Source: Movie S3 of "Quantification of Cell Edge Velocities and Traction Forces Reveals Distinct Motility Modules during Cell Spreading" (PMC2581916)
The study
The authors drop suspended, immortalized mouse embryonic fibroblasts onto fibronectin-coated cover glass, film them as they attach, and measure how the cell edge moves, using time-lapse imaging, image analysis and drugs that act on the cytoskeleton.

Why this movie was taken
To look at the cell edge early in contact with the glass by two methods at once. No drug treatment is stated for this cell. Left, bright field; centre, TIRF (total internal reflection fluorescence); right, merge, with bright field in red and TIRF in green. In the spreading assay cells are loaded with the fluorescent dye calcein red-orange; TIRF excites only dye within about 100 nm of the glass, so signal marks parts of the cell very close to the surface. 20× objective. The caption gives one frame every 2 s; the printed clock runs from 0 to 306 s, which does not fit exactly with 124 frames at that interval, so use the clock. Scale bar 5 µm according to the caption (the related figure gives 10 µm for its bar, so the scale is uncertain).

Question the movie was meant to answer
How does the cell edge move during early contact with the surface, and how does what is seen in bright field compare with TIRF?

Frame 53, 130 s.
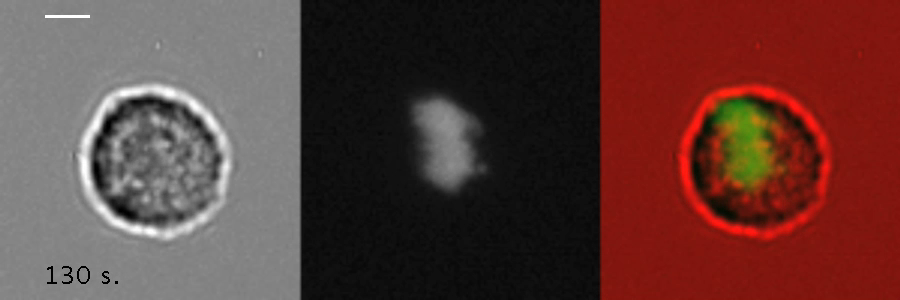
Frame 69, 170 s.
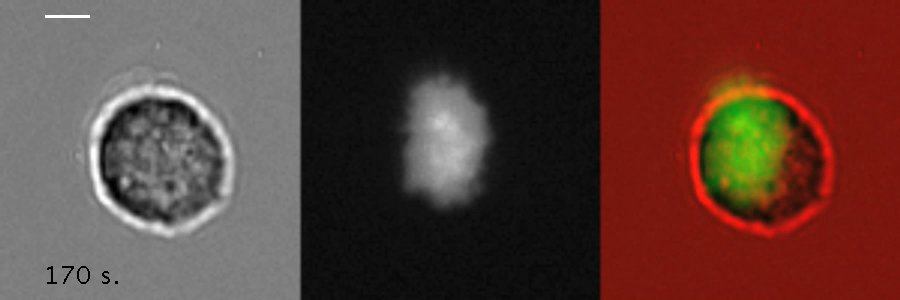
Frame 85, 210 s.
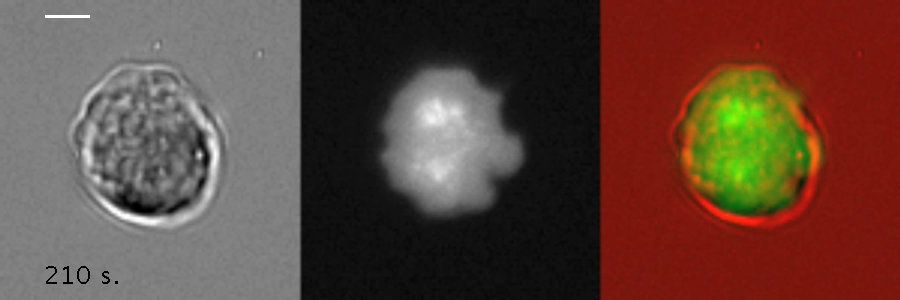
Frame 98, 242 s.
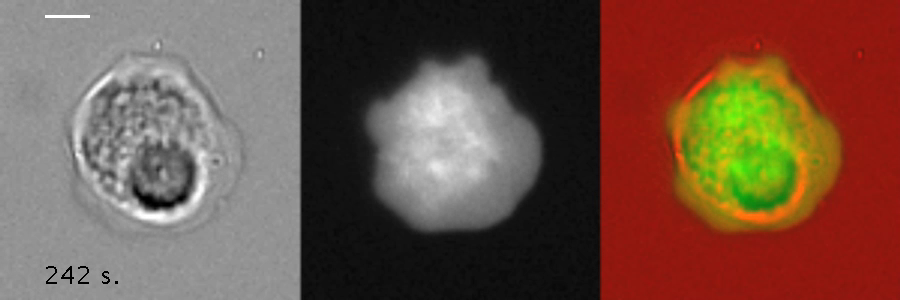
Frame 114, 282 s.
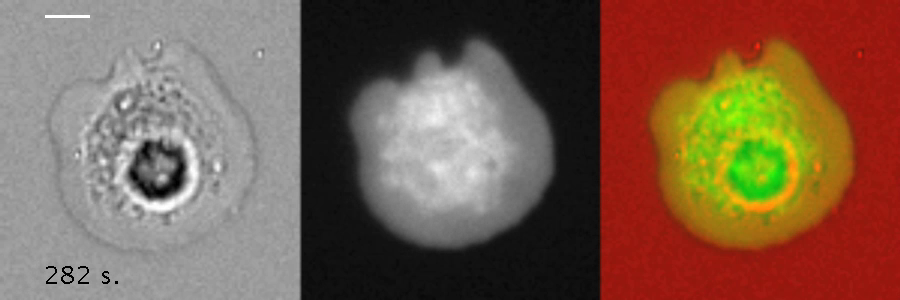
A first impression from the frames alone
Stepwise and smooth advance coexist on different sides of one cell before smooth advance takes over. Seen in frames: one side gains contact in jumps (a finger-like lobe by 174 s, a 1.7-1.9 µm jump at 174-176 s, more steps to about 202 s). From about 176 s the opposite flank extends a rounded lobe almost without steps, and by 242 s it is a broad, smooth front. Known: fibroblast-like cells can pass from a blebbing basal phase to fast lamellipodial spreading. Inference: the switch starts at one place and spreads round the edge, so it is unlikely to be triggered by a signal that reaches the whole cell at once. The gliding lobe appears where bright field still shows overhanging body and no popped-out lobe, so a preceding bleb may not be required.

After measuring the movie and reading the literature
Cell edge switches movement style side by side
As one fibroblast settled on glass, one half of its contact edge glided smoothly outwards while the other half still moved in sudden bleb-like jumps for about another 30 seconds, and the source paper's own velocity map of this cell already shows this.

What is untested comes first: this is one cell with no actin marker, so neither the cause of the switch nor the nature of the smooth edge can be shown here, and I could not make a reliable map of switch times.

When a rounded fibroblast lands on fibronectin it first probes the glass with short, quick blebs (P0), then spreads as a continuous sheet (P1). The first reader noticed one side gliding while the other still jumped. That is correct for this cell. I rebuilt the clock from the printed digits; every fifth time point is missing. Radial kymographs at three thresholds gave the same layout. Of ten fast jumps between 168 and 208 s, all ten lie in the upper and left half; in the preceding 38 s the halves were alike, seven and six. One jump reached 1.79 µm at 174-176 s. The right flank meanwhile advanced 5.9 µm by 242 s without exceeding 0.17 µm/s. No sector jumps after about 204 s. Bright field shows blebs at the upper left in the same period. Some measurements fit less well: two lower sectors also have stepwise advance in 150-210 s, and small steps remain beside the lobe.

The interpretation needs trimming. Switch times were patchy and the detector noisy; the authors' map shows separate domains, so one spreading front is not established. A stagger of 30 s does not exclude a signal reaching the whole cell. Whether a bleb must come first is not settled: neighbouring sites had jumped earlier, but the core of the lobe shows no step above 0.36 µm. The paper tests this better: with blebbing blocked by Rho-kinase inhibitor, P1 still followed.

This is the cell of Fig 5, and Fig 5B plots the event: continuous protrusion starts on the right flank near 2 min, while bleb patches persist elsewhere until about 2.5 min. The abstract mentions neighbouring regions in different modes; the Discussion says there was very little overlap between blebbing and continuous protrusion. One other cell, in Movie S1, has a shorter offset with much of its edge switching together. In supplementary maps, judged by eye, cell 650 is strongly staggered while 649 and 655 are not. Reviews describe blebs and lamellipodia together in other settings.

So the finding is real and plotted in the source, though not spelled out. What remains is a modest qualification: in this cell the switch is not simultaneous round the edge.

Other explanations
1. Off-centre or overhanging body makes one flank only look smooth. For: the body overhangs on the right. Against: the lower/right half showed 6 fast events in 130-168 s. Probability 0.05.
2. Time gaps of 4 s mimic jumps. Against: large jumps fall in true 2 s intervals (172-174, 174-176, 194-196, 202-204 s), and the flank is smooth across the same gaps. Probability 0.01.
3. Threshold or brightening effect. Against: same layout at three thresholds. Probability 0.02.
4. The lobe is a slow bleb, not a lamellipodium. Against: it becomes a broad thin sheet by 242 s without retracting. Not excluded at first emergence. Probability 0.1.
5. Within the main explanation: one global trigger with local delays, independent local triggers, or a travelling front. Not separable with one cell and no marker.

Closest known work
Nearest: PMC2581916 (source, opened). Same cell and same kinematics, plotted in Fig 5B. Left as new: only the explicit description and timing of the overlap, which qualifies the text's 'very little overlap'.
PMC3989058 (bleb review, opened at passages): cells in early development 'often form both lamellipodia and blebs at the same time', and Walker cells switch with substrate adhesion; migration, not onset of spreading.
PMC4773234 (opened at passages): only blebs on first seeding, later blebs with lamellipodia at the leading edge; slower, no edge map. It cites Norman et al 2011 on blebbing in endothelial spreading, which I did not find or open.
PMC6310885 and PMC2639383 (search listing only, a check, not opened): fibroblast spreading; Arp2/3 in spreading cells.

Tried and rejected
Drift from two debris spots: centroids too noisy to use; the spots do not visibly move in bright field, and whole-field drift would not make only one half jump. Automatic onset detector: first run failed; the second gave scattered, partly false onsets because pauses between blebs can count as smooth and slow sectors never qualify. Not run: normal-velocity contour analysis, measured switch times in other cells' maps, any test of cause. Searches for the spatial order of the P0-P1 switch gave nothing closer than the source.

